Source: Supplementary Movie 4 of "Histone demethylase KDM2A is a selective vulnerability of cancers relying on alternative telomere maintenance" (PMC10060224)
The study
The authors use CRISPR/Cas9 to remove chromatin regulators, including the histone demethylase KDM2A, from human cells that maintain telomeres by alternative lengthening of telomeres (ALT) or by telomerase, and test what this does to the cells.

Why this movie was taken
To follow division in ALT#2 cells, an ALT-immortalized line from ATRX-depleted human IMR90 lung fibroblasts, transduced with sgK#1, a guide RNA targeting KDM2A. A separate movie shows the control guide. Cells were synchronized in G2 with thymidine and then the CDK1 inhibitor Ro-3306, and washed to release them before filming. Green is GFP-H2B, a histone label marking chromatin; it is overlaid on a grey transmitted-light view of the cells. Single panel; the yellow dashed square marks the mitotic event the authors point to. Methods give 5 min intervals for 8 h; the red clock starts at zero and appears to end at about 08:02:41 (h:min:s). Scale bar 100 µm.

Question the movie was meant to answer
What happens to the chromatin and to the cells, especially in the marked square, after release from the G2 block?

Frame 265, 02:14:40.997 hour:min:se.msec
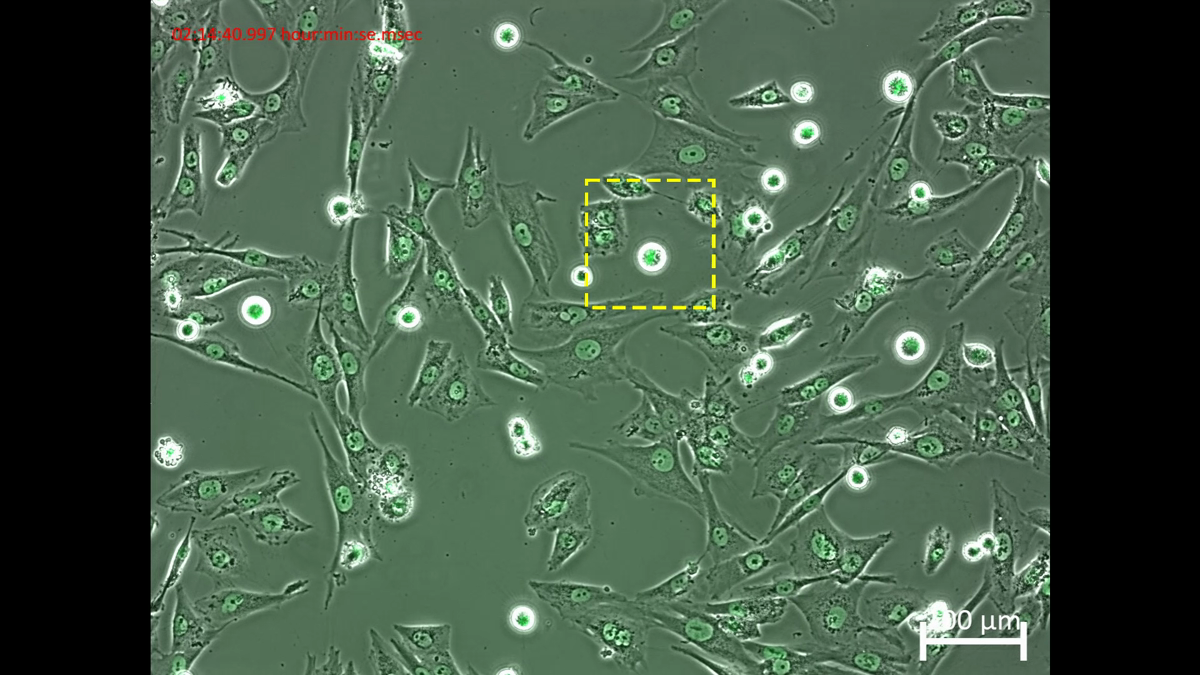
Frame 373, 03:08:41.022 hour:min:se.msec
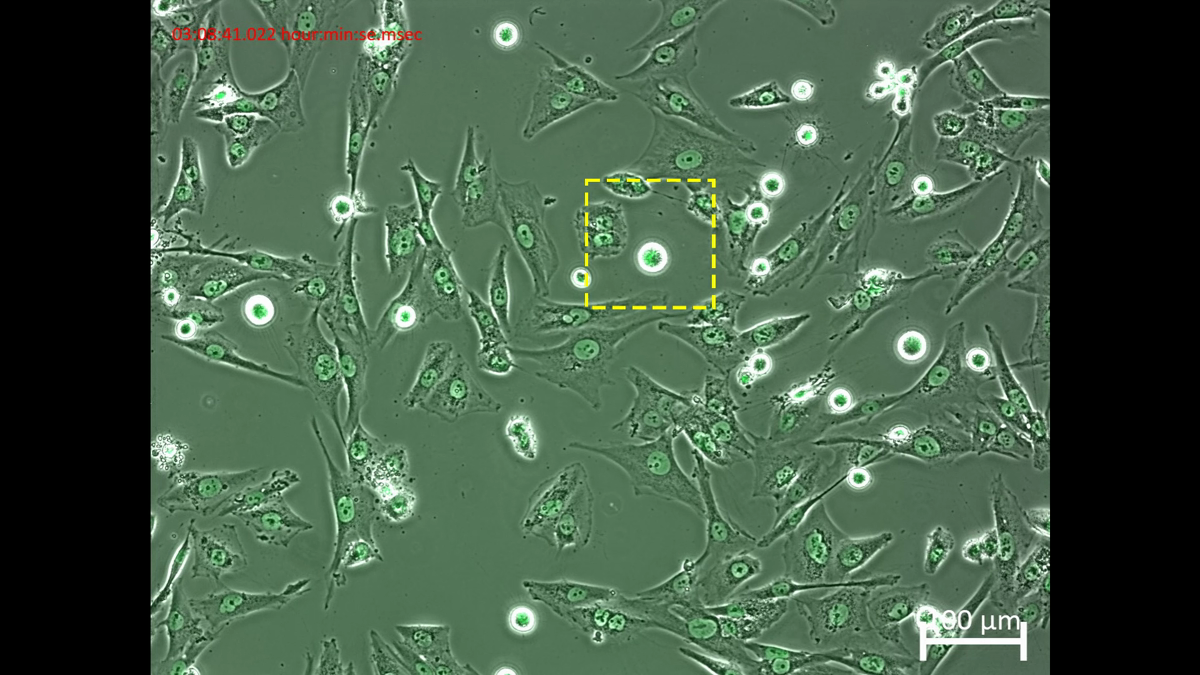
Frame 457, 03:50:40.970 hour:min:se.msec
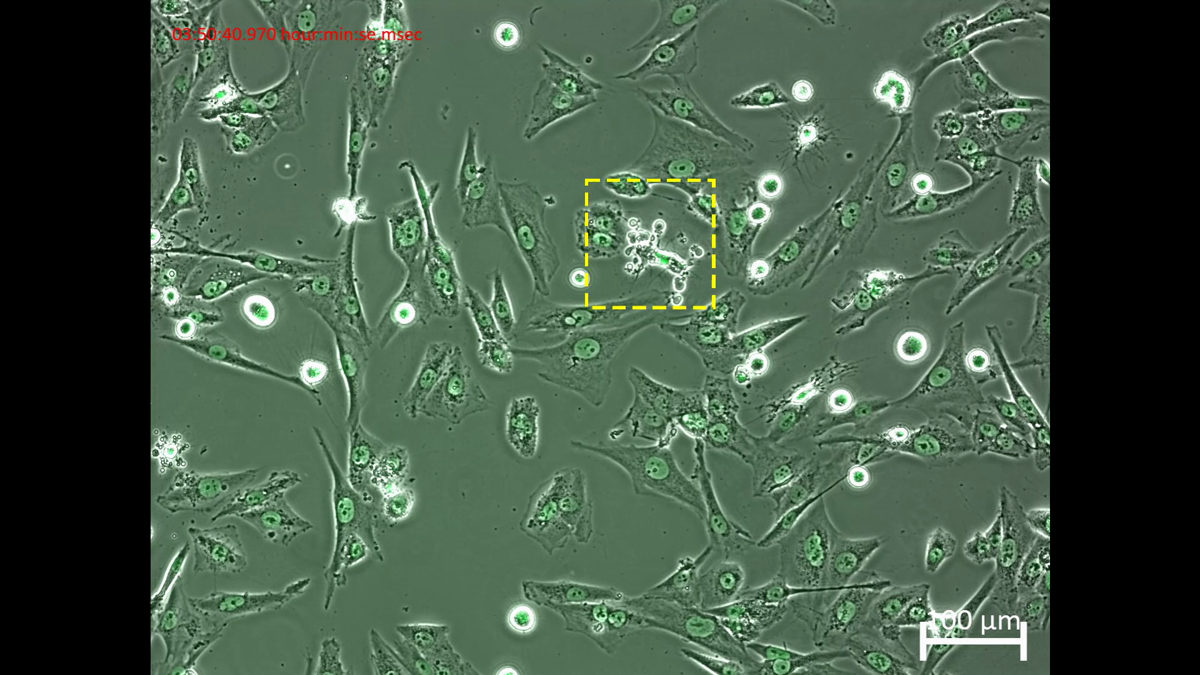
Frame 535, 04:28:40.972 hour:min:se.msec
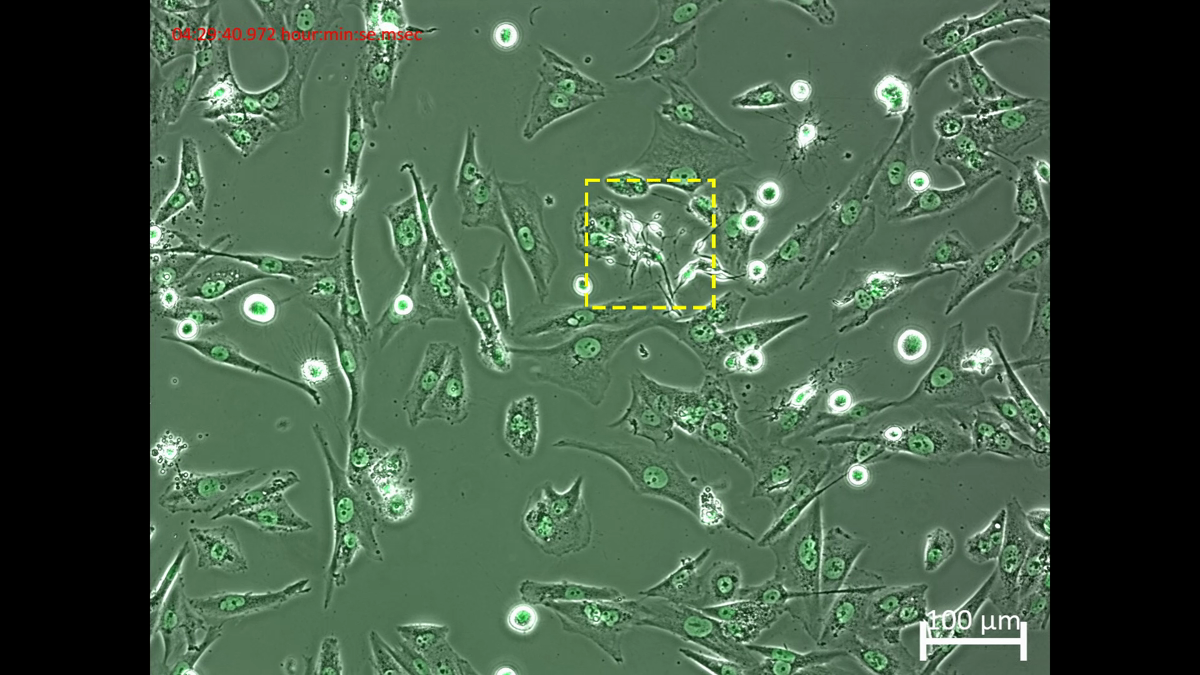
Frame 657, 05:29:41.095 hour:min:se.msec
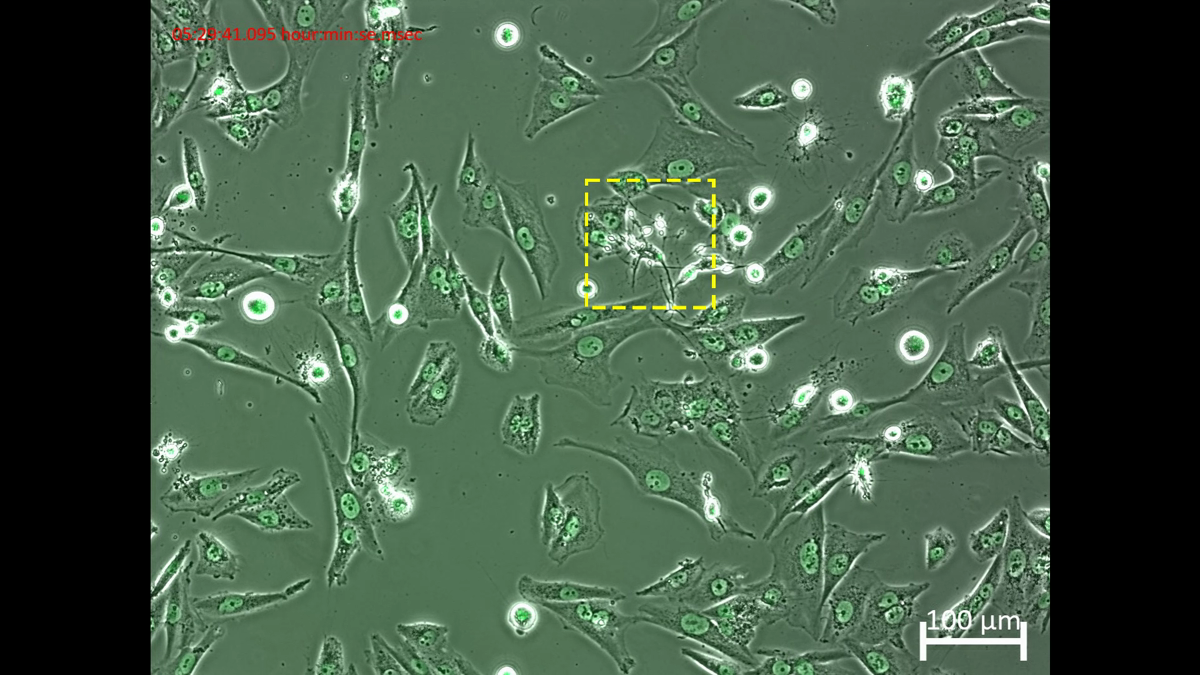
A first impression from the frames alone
Blebs of the dying arrested cell turn into pointed, strand-linked fragments spread far beyond the original cell. Seen: round blebs burst out by about 3:23-3:26. Between about 3:50 and 4:08 they become lemon-shaped or pointed pieces joined by thin strands, spanning much of the square, several times the sphere's width. They then persist for hours. Established: apoptotic cells of other types can disassemble through beaded protrusions. Inference: death from mitotic arrest may end in an ordered disassembly using retraction fibres or new protrusions, with residual cytoskeleton or adhesion pulling round blebs into spindles. The notes treat this mainly as residual attachment.

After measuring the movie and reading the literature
Dying dividing cells bubble, then sprout tethered spikes
Round cells that burst into bubbles in these movies grew spikes, arms or strands 21 to 60 minutes later in nine of the ten cells checked, control and telomerase cells included, but only the marked cell turned into strand-linked spindles spread over several cell widths with its DNA drawn apart along a strand.

Untested first: nothing in these files labels caspase activity, phosphatidylserine, actin, tubulin or adhesions, so the cause of what follows is inferred.

The marked cell rounds up, stays arrested with condensed chromatin, then blebs at frame 397 (about 3:20:40). Some 30-36 min later, at frames 457-469, round blebs become lemon-shaped or forked, dark tapered processes appear and thin strands join the pieces. Textured area rises from about 2,500 to 6,400 px by frame 481 and then plateaus; the pieces span three to four sphere widths by eye. The observation is real, except that many side spindles round into beads later.

In this cell one chromatin mass becomes two, and their separation grows from about 12 to 34 um in 18 min, then holds for over 3.5 h. That is one cell. Chromatin stays single in three of three other Movie 4 cells measured, and in Movie 2's cell it splits at blebbing, before strands appear. I therefore do not claim that strands generally tear chromatin apart.

The broader sequence does recur. In Movie 4, five of six rounded cells that burst into blebs then grew spikes, beaded arms or strands; the sixth burst about 21 min before the end and had none. One cell in Movie 2, one control cell in Movie 3 and two in Movie 6 did likewise, with delays of 21-60 min. That is nine of ten, but cells outside Movie 4 were picked because the sequence was visible, and deaths in Movies 1 and 5 were not counted. The spectacular spindle form is clear in one. The sequence is not specific to KDM2A loss or ALT, and a cell blebbing from interphase (J) also left a tailed remnant. Two lobed cells, A and I, re-spread alive, so lobing alone is not death.

Late strands do not match the earlier retraction fibres (r -0.07 to 0.04, against 0.735 for the early control), though a weak match (0.41) persists to just before the burst and debris hides part of the field. Reuse is unsupported, not excluded.

The best explanation is apoptosis-type disassembly with new processes after blebbing, on fibronectin. The authors report mitotic death and picture a spiky ALT#1 remnant without comment; Fig. 6 and Supplementary Fig. 11 add nothing on shape. Apoptopodia after blebbing are known in blood cells, and adherent footprints in apoptotic fibroblasts. This is a new case of a known kind, of modest interest.

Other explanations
(a) Blebs drawn along earlier mitotic retraction fibres, about 13%. Tested in 1 cell. Positive control: two early epochs r=0.735, z=5.4; frame 121 r=0.665. The match declines but stays positive up to the burst (r=0.43 at 361, 0.41 at 391, peak off by up to 2.5 degrees). Late strands r between -0.07 and 0.04 near zero rotation, z at most 1.7, no consistent peak. The residual 0.41 may be halo or surviving fibres, and bright debris hides part of the area, so reuse is unsupported, not excluded.
(b) Passive settling or pull by neighbours, about 12%. For: pieces touch neighbours at left, right and bottom; E and C also lie against neighbours; free debris drifts elsewhere. Against: tapered processes on isolated pieces, near-simultaneous onset, drift under 1 px.
(c) Live fragments re-spreading after failed division, about 9%. For: Movie 4 cells A and I split into lobes, rejoin and re-spread with nuclei, so lobed bursting alone is not death. Against: the marked cell regains no normal nucleus and the pieces barely move for 4 h.
(d) Focus, compression or saturation artefact, under 1%.

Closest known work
PMC4490561 (opened passages), nearest: it states that string-like apoptopodia form only after blebbing in T cells and separate the blebs, and describes beads on strings in monocytes. Same: order of events, strings, dispersal. Differs: blood cells; nucleus excluded from monocyte bodies.
PMC12528690 (opened passages): 'footprint of death', actin-rich anchored remains of apoptotic adherent cells, including mouse fibroblasts on fibronectin; it separates these from apoptopodia that actively radiate. Same: adherent remains. Differs: left by retraction, while here a round cell extends outward later.
PMC12384366 (abstract only): echinoid spines in apoptotic HeLa. PMC12817897 (abstract only): detyrosinated tubulin in beaded apoptopodia.
Left as new: the sequence in rounded fibroblasts on fibronectin (9 of 10 cells), and a bleb-spindle-bead cycle with chromatin drawn apart (1 cell). Checks found no paper on microtubule spikes in apoptotic adherent cells; I recall such work but could not check it.

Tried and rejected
Specificity to KDM2A loss or ALT: rejected, since a control ALT#2 cell and two KDM2A-depleted telomerase cells do it. Strands pulling chromatin apart as a general rule: not supported. Retraction-fibre reuse: not supported in the one cell tested. Drift, repeated frames and splicing: excluded. Most crops in checks were misplaced by my overview scale; a check re-located them. Not counted: A and I (survive), G (unclear), H (no burst), J (interphase start), the left-edge cell of Movie 3 (no clear burst). The green mask also caught yellow dashes and neighbours, and the 76 px value for Movie 2 at frame 1201 includes a neighbour.

